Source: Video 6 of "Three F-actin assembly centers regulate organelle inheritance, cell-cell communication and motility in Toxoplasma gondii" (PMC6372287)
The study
The authors examine how the parasite's three formins, its actin nucleators, relate to actin filaments in cells and to processes such as gliding motility, using gene disruption, an F-actin chromobody and live imaging.

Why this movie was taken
It is one of two movies of extracellular tachyzoites filmed by Reflection Interference Contrast Microscopy (RICM) to look at contact with the substrate during gliding. Freshly egressed parasites were placed on gelatin-coated glass at 37°C and stimulated with BIPPO (5 µM), a phosphodiesterase inhibitor, to induce gliding. The strain is not stated for this movie. There is no fluorescent marker: the greyscale contrast depends on how close the cell surface is to the glass, and close contact generally appears dark in RICM. Single panel; several parasites are in view and a white arrow has been added. 63x objective, acquired at 2 frames per second; the printed clock runs from 0.0 to 30.0 sec. No scale bar is visible.

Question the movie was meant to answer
Which parts of the parasite are in contact with the surface as it moves, and does this change over time?

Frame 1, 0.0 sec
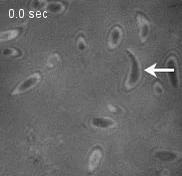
These are *Toxoplasma* tachyzoites, crescent-shaped cells that glide without cilia or crawling protrusions. From other work, micronemes at the apical end secrete adhesins such as MIC2, which bind the substrate and couple through a connector to short actin filaments beneath the plasma membrane. Myosin A, anchored in the inner membrane complex, drives the filaments rearward, so the cell moves forward, and proteases then release the adhesins. Formin 1 at the apical tip supplies much of this actin. BIPPO blocks cGMP breakdown, activating protein kinase G and calcium release, and so promotes microneme secretion. The experiment asks where this machinery grips the glass, and whether the grip shifts during a glide.

At the start, the parasites differ in attachment. The arrowed cell lies along its length, with a continuous dark zone of close apposition from its narrow, probably apical, tip through most of the body; its broader, probably posterior, end has a bright margin and seems slightly raised. Several neighbours have shorter central or one-sided contacts, and one near the bottom is mostly bright, so probably barely attached. Small profiles may be parasites touching by one end. Close apposition need not mean adhesin binding, and a single frame cannot show who is gliding.

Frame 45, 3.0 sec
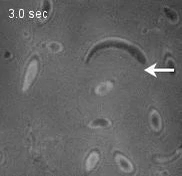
The arrowed tachyzoite is gliding, and its narrow end leads, which supports calling that end apical. The tip moves steadily along a curved, counterclockwise path while the rear makes little net progress until about 2 seconds, then follows along the arc. Over the same interval its close-contact zone lengthens greatly and, by 2.5 to 3 seconds, reaches the posterior end, which has lost its bright, raised-looking margin. The stiff microtubule-supported pellicle probably cannot stretch this much, so the body is more likely flattening and unbending onto the glass. Apical adhesin engagement and rearward actomyosin traction could pull the front ahead before the rear is drawn along, but neither molecule is visible here.

Counterclockwise circular gliding is well known in tachyzoites and is attributed to their chiral cytoskeleton. The elongated parasite at the left instead loses its dark central contact as it reorients, probably lifting off, while the short-contact cell below the glider stays in place. Being near the surface is therefore not sufficient for productive gliding.

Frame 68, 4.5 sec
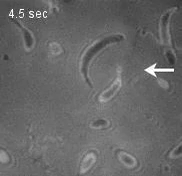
The arrowed tachyzoite is now gliding as a whole: its posterior end moves along the arc at least as far as the apical tip in each half-second, and fastest in the last step, so the earlier lag is gone. The cell keeps one continuous close contact, extending into the thin tip, and after its early lengthening its traced length no longer changes much, which suggests the body is now fully laid down on the glass. By 4.5 seconds the rear contact is narrower with a bright rim, perhaps the first sign of the tail peeling up. Rearward-driven adhesins probably carry the body forward while contacts at the back are released, possibly by rhomboid proteolysis, which RICM cannot show.

I earlier read the parasite at the left as lifting off, but it regains a dark contact by 3.5 to 4.0 seconds and advances with a slender end leading. Temporary detachment followed by re-engagement would fit helical gliding, although rotation is not resolved. The central cell is exposing more of its length near the glass, whereas the short-contact cell below it stays put.

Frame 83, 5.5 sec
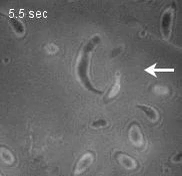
The arrowed tachyzoite is swinging its rear around faster than its front advances. Over this second the posterior end travels about twice as far as the apical tip, yet the body's traced length falls by only about 5 percent, too little for elastic shortening to explain the difference. Much of the extra distance arises because the rear sweeps sideways, along a wider arc outside the tip's path, as a stiff crescent turning tightly would. The posterior contacts therefore probably slip or release easily while traction farther forward sets the turn. The rear has not lifted off, so the peeling I suspected is not confirmed; its close contact persists but becomes uneven and the middle broadens, with a constriction by 5.5 seconds, perhaps where adhesion is being released.

The left parasite keeps gliding narrow end first, supporting re-engagement. The central cell instead turns bright as the glider's tip nears it, probably losing proximity to the glass, so its earlier approach was temporary. Two parasites appear at lower right by 5.0 seconds, probably settling from suspension; only the slender-tipped one makes extensive close contact. The short-contact cell still stays put.

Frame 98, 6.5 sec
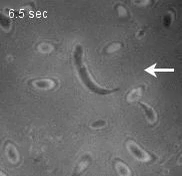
The arrowed tachyzoite keeps gliding, with its two ends becoming more evenly matched: the posterior end moves much farther than the apical tip in the first half-second, and the tip then speeds up until it nearly keeps pace. Contact length is roughly maintained as the body opens into a shallower curve. Close apposition still runs from the thin tip to the rear, so it glides without visibly lifting its tail. The constriction moves forward with the body instead of staying fixed on the glass. This weakens my suggestion that it marks local adhesion release; a body bend or local lift is equally possible.

The slender-tipped neighbour pivots about its nearly stationary narrow end while its rear swings, suggesting apical anchorage without productive traction. At upper right, another parasite's long contact shrinks to a short patch, probably as part of its body lifts. The left parasite continues gliding out of view. Bright cells near the glider's tip shift abruptly without dark contacts, more like drifting than gliding, although their identities are uncertain. The short-contact cell remains in place.

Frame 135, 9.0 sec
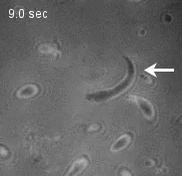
The arrowed tachyzoite is in sustained circular gliding, turning through about a quarter of a counterclockwise circle in 2.5 seconds. Its apical tip slows after 8 seconds while the posterior end keeps its pace, and over the whole interval the rear covers about 40 percent more distance than the tip. The cell's length does not change, so nothing recoils: the rear is simply swept along a wider circle than the tip, sliding partly sideways. Close contact spans most of the body throughout. It pales at the tip at 8.0 seconds and is restored by 8.5, possibly a brief apical lift and re-engagement. Traction along much of the contacting surface, with adhesion continually made in front and released behind, would fit this, though RICM cannot show where force is produced.

The stationary short-contact cell loses its dark patch, so its attachment was not permanent. The left-hand cell gains a larger contact and shifts slowly, either weakly gliding or drifting. The slender-tipped neighbour's narrow end turns bright while its body stays close to the glass, so my apical anchorage reading no longer holds, unless another cell overlaps it.

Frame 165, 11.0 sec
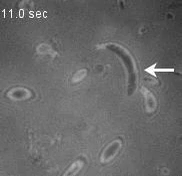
The arrowed tachyzoite keeps gliding counterclockwise while its apical end comes away from the glass. Contact reaches the thin tip until 10.5 seconds, but by 11.0 the foremost part has turned bright while the rest of the body stays dark to the rear. The tip still moves on, yet the front edge of contact has not, so the tip is probably raised and may be reaching toward its next attachment site. The paling at 8.0 seconds may have been a milder version.

The rear outpaces the tip throughout and keeps advancing during the lift, so tip contact is not needed at every instant. Actomyosin traction beneath the body could sustain this movement, as could elastic recoil.

The slender-tipped neighbour's contact shrinks and fades as it turns, suggesting detachment. The lower oval cell's contact lengthens instead, with only slow displacement, so close apposition alone again does not give fast gliding.

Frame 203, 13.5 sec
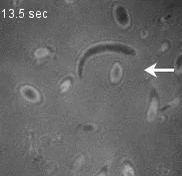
The arrowed tachyzoite has re-engaged its apical end and continues its counterclockwise glide. At 11.5 seconds a faint contact appears at the very tip, ahead of a segment that is still bright, and by 12.0 close apposition is continuous to the rear. The lifted tip therefore seems to have landed farther along the arc, supporting my reach-and-reattach reading; fresh apical adhesin engagement is a likely but unseen basis. Both ends slow after 12 seconds as the tip meets a bright neighbour. That cell was already moving before the tip reached it and shifts at a similar rate afterwards, so it is probably drifting, and a push from the glider is possible but unproven. The tip speeds up again by 13.5 seconds. A notch in the rear contact at 13.0 seconds is gone half a second later, without the tail lifting.

The slender-tipped neighbour, which I thought was detaching, now has close contact along its thin end while its body stays bright, suggesting a partial, tip-first attachment. The parasite at the top gains a broad contact but moves only slowly.

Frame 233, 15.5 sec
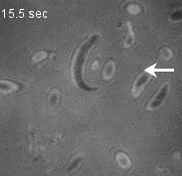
The arrowed tachyzoite keeps gliding counterclockwise with its two ends out of step. The posterior end advances steadily, while the apical tip almost pauses from 14.0 to 15.0 seconds and then speeds up, curling inward as a thin contact by 15.5. Contact length falls by less than a tenth while the rear moves about three times as far as the tip, because the rear straightens as the front bends and the tail swings around outside the tip's path. Bending and sideways sliding therefore absorb most of the mismatch. Close apposition runs from tip to rear throughout and is strongest near the front, consistent with traction along the body while the tip steers.

A parasite at the right appears to arch between two end contacts at 14.0 seconds. It then makes continuous contact and shortens strongly, its far end drawing toward a nearly fixed one, which suggests elastic recoil toward an anchored end. The top parasite's broad contact shrinks to a spot by 14.5, probably as its body lifts. The bright neighbour keeps moving after the glider's tip turns away, as expected if it drifts.

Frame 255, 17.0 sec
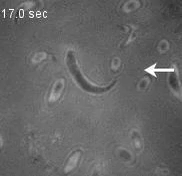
The arrowed tachyzoite keeps gliding counterclockwise, and its posterior end outruns the apical tip in every half-second, by about 60 percent. The body's length hardly changes as the sharp bend near the front spreads into an even arc, so the rear's extra travel comes from swinging wide. The closest part of the contact, near the front at 15.5 seconds, lies toward the rear half by 17.0, having barely moved over the glass while the cell slid past it. This is what adhesins laid down in front and carried rearward relative to the body would produce; in other work *Toxoplasma* constrictions form apically and stay fixed in a 3D gel while the parasite moves through (PMC9839348). Unevenness of the gelatin could also leave a fixed pattern.

At 16.5 seconds, close contact breaks just behind the tip, leaving a faint dark spot ahead of a bright gap; by 17.0 it is continuous again, farther along the arc. This resembles the episode at 11.0 to 12.0 seconds, so brief apical lift and reattachment may recur during gliding, while most of the body stays in contact.

At the right, one of two close-contact neighbours disappears from the near-glass zone by 16.5 seconds and the other shrinks to a small patch, probably by tilting upright. That weakens my elastic-recoil reading of the parasite there. The bottom-left parasite also loses its dark contact, whereas the lower oval cell has one by 17.0.

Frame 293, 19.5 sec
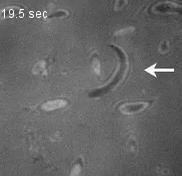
The arrowed tachyzoite keeps gliding counterclockwise while its contact pattern stays behind on the glass. At 18.0 seconds the tip turns bright while the body stays dark to the rear, and by 18.5 close contact is restored farther along. The pale stretch left by this lift does not vanish: it lies just behind the reattached tip at 18.5 and nearer mid-body by 19.5, at almost the same spot on the glass, as the cell slides past it. The front end therefore seems to set where the cell touches, and the body behind follows that pattern. Rearward transport of engaged adhesins at the cell's own speed would do this, although a dip in the gelatin could as well. The lift comes at nearly the same heading as the paling at 8.0 seconds, one lap earlier.

The posterior end covers about 30 percent more ground than the tip at unchanged body length, as it sweeps the wider circle, and by 19.5 seconds the apical end hooks inward again. Both ends slow after 18.5 seconds, as expected if traction or resistance fluctuates. Apical lift and reattachment recur without stopping the cell, making traction beneath the body more likely.

The lower oval cell's contact is gone by 18.0 seconds. The bright neighbour beside the glider's rear rotates and loses its dark centre, probably detaching; jostling or drift could turn it. Below the glider, a newly arrived parasite gains a longer contact by 19.5 seconds, probably settling.

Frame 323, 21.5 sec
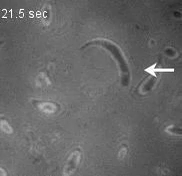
The arrowed tachyzoite keeps gliding counterclockwise, turning through roughly three quarters of a right angle in two seconds. Its posterior end covers about a third more ground than the tip, which speeds up in the last half-second and hooks inward. At 21.0 seconds the tip turns bright while the rest of the body stays close to the glass; by 21.5 a thin contact is restored farther along the arc. This lift matches the one at 11.0 seconds closely in heading and falls near the same place on the glass, one lap later, so it may be prompted by the substrate, by flow or by a repeating phase of the glide. It again occurs without a stop, which supports traction beneath the body carrying the cell between apical grips.

The pale place left by the 18.0-second lift still sits at the same spot on the glass at 20.0 and passes under the rear part of the body by 21.0, supporting a contact pattern set by the front. A different pale interruption, just ahead of the posterior contact from 20.0 seconds, keeps a nearly constant distance from the rear. It travels with the cell, so a raised or constricted part of the body is likelier there than a release site fixed on the glass.

The parasite I described as settling retains its contact, turns and advances, but soon slows, suggesting weak gliding or drift. The bright cell near the glider's rear fades away, probably unattached.

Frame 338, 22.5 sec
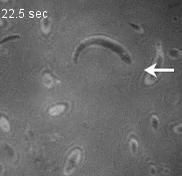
The arrowed tachyzoite keeps gliding along its counterclockwise arc with its ends diverging: the posterior end speeds up while the apical tip slows slightly. Contact length hardly changes as the front curls and the rear straightens, so bending is redistributed. The rear swings outside the track the front laid down, so posterior contacts probably slip or release easily instead of following fixed sites.

At 22.0 seconds close contact is interrupted behind a dark apical segment. This gap lies where the tip was raised at 21.0 seconds, so the cell has landed its front beyond the gap and is sliding its body across it. By 22.5 contact is closing there, though the stretch is still paler. As with the lift at 18.0 seconds, the place where the tip fails to touch stays lightly touched by the body that follows. The separate pale posterior interruption shrinks to a small bright spot while still travelling with the rear, favouring a transient local lift over a fixed body feature.

The parasite beside the arrow loses most of its contact and its rounded end turns bright, probably lifting. At upper left, a slender parasite enters at a speed similar to the arrowed cell's, with extensive close contact, consistent with a second glider.

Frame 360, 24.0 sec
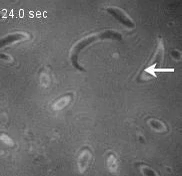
The arrowed tachyzoite keeps gliding counterclockwise with its ends out of step. Its posterior end advances about two to three times as far as the apical tip until 23.5 seconds, then the tip speeds up and hooks inward. Contact length changes little, so the faster rear mainly straightens its bend and swings wide. By 24.0 seconds the tip and rear are strongly apposed, with a paler, narrower stretch about a third of the body length from the rear. The pale gap left by the lift at 21.0 seconds lay well forward in the body at 22.5, so this is probably the same gap, with the cell having slid past it. The small posterior gap has gone, supporting a transient local lift.

A parasite near the glider's rear extends its short contact to nearly body length. Its narrow end moves forward while its far end lags, echoing the arrowed cell's start and suggesting tip-led engagement, though settling could contribute.

The second glider at upper left advances until 23.5 seconds, then its front turns bright and swings back as its body contact broadens. Its front has probably lost its grip, in contrast to the arrowed cell's lifts, which did not interrupt advance.

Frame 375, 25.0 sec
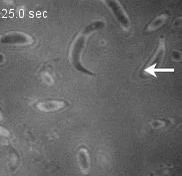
The arrowed tachyzoite swings its posterior end around steadily while its apical tip regains speed. The rear covers more than twice the tip's distance in the first half-second and still nearly twice in the second, when the tip speeds up by about half and extends a thin, strongly apposed contact along the arc. Body length is unchanged. The rear swings outside the front's track, so its contacts probably slip sideways while the front holds, driven by actomyosin traction, elastic unbending or both.

A marked pale constriction now divides the contact about a third of the body length from the rear. It is clearly farther forward than the interruption seen at 20.0 to 22.5 seconds, which lay about a seventh of the length from the rear, so the two are not the same site; a weaker pale notch at that earlier level is also present. The marked constriction descends from the gap that moved back along the body, but it now keeps its distance from the rear, so the sharp bend here may hold this part of the body up and carry it along.

At upper left, the second glider keeps its broad contact but pivots with little advance, its front still raised. The parasite near the glider's rear also turns, without its visible end following, so tip-led gliding there remains unproven. Bright cells lower down rotate or shift without close contact, consistent with drift.

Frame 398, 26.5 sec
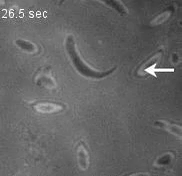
The arrowed tachyzoite keeps gliding counterclockwise, its posterior end again the faster. The rear covers about twice the tip's distance until 25.5 seconds, and the difference then narrows as the tip speeds up. Contact length hardly changes while the body opens from a hooked shape into an even arc, so the extra rear movement probably comes from releasing bend and from the rear's wider path. The tip stays close to the glass at every time sampled and curls inward again by 26.5 seconds, so a faster rear does not depend on an apical lift.

The pale constriction fills in as the rear straightens and is gone by 26.0 to 26.5 seconds. In its last second it therefore seems tied to body bending more than to lasting loss of adhesion.

The parasite that turned near the glider's rear now proves to be gliding: its far end moves off forward, after its leading end has left view, and by 26.5 seconds a dark front appears farther along the top edge. It has repeated the arrowed cell's start, with the front leading and the rear following later. At upper left, the second glider's contact shrinks from its far end while its raised front stays nearly in place, suggesting progressive detachment or tilting without traction. At lower right, a newly arrived parasite broadens its contact within a second, probably settling.

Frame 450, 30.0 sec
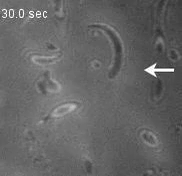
The arrowed tachyzoite ends the movie still gliding, having turned through roughly 150 degrees counterclockwise in this interval. Its posterior end outpaces the apical tip at first, the two then move about equally, and the rear leads again in the last second. Contact length changes little while curvature moves along the body. At 28.5 seconds the tip brightens as the body stays dark to the rear; by 29.0 a thin contact is restored farther along the arc. The front pales once more at 29.5, where a small bright cell lies beside it, and is dark again at 30.0. Apical lifts thus return in the same half of the lap as before. Contact with the glass is continuous along most of the body but intermittent at the tip, probably with actomyosin traction beneath the body carrying the cell between apical grips. This lap lies about a fifth of a body length away from the first, so the loops do not retrace one track.

At upper left, the earlier second glider's contact shrinks and is gone by 27.5 seconds, supporting detachment. The parasite gliding along the top continues counterclockwise with extensive close contact, its front curving down at left by 28.0 seconds; from 28.5 that front is bright, so its apical end has probably lifted. The bright spindle-shaped cell turns and shifts with only a small contact at its thin end, more like loosely tethered drift.

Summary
*Toxoplasma* tachyzoites glide, in the accepted model, when secreted adhesins couple the substrate to actin filaments that myosin A drives rearward. None of these molecules is visible here; RICM shows only how close the cell lies to the glass. The arrowed parasite began at 0.0 seconds with its rear slightly raised. By 3.0 seconds its narrow, probably apical, end had advanced, its contact had lengthened, and its rear had come down and begun to follow. It then glided counterclockwise until 30.0 seconds, making nearly three circles at about ten seconds each with no sustained stop, at about a fifth of a body length per second. Its length stayed constant to within a few percent. The rear outran the tip in almost every half-second because it swept a wider circle, sliding partly sideways, so no stretch-and-recoil cycle is needed. The tip repeatedly lost and regained contact while the cell kept advancing, so traction beneath the body probably carried it through these gaps. Most neighbours settled, tilted or drifted; one glided along the top for about five seconds, also counterclockwise and front first.

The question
The movie answers largely. During sustained gliding, close apposition runs along most of the body, commonly from thin tip to rear (6.5, 15.5, 22.5 and 30.0 seconds). It does change: the footprint extends to the rear by 3.0 seconds, and the tip brightens at 11.0, 18.0, 21.0 and 28.5 seconds, more weakly at 8.0, with contact restored farther along within about a second. At 16.5 seconds a gap opens just behind the tip instead. From about 11 seconds, close and pale stretches move back along the body at about the cell's own speed, so they stay nearly fixed on the glass. However, RICM cannot separate adhesion from mere proximity or locate force, half-second sampling may miss brief lifts, and only one parasite glides throughout, of unstated strain.

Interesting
1. The front sets a contact pattern that the body then slides over. The pale place left by the lift at 18.0 seconds stays at one spot on the glass until about 21.0 seconds. This fits engaged adhesins held still while the cell moves past, like the stationary constrictions of tachyzoites in 3D gels (PMC9839348). Uneven gelatin could mimic it. The observation is fairly secure, its cause open. Labelled adhesin or the F-actin chromobody with RICM, on smooth and patterned surfaces, could decide.

2. Apical lifts recur at similar headings each lap: 11.0 and 21.0 seconds match closely, 8.0 and 18.0 roughly. The substrate, medium flow or a repeating phase of body rotation could time them; three laps cannot tell. Confidence is moderate. Reversing flow or rotating the dish would test this. A separate pale notch about a seventh of the length from the rear (20.0 to 22.5 seconds) travels with the cell and is more likely a bend or local lift.

3. Several neighbours gain broad close contact yet barely move, so apposition does not suffice for gliding. They may lack adhesin engagement or organised actin flow, or simply be settling or damaged. The observation is moderately secure, its cause unknown. Viability and calcium reporters, and comparison with MIC2- or Formin 1-depleted parasites, could test this.

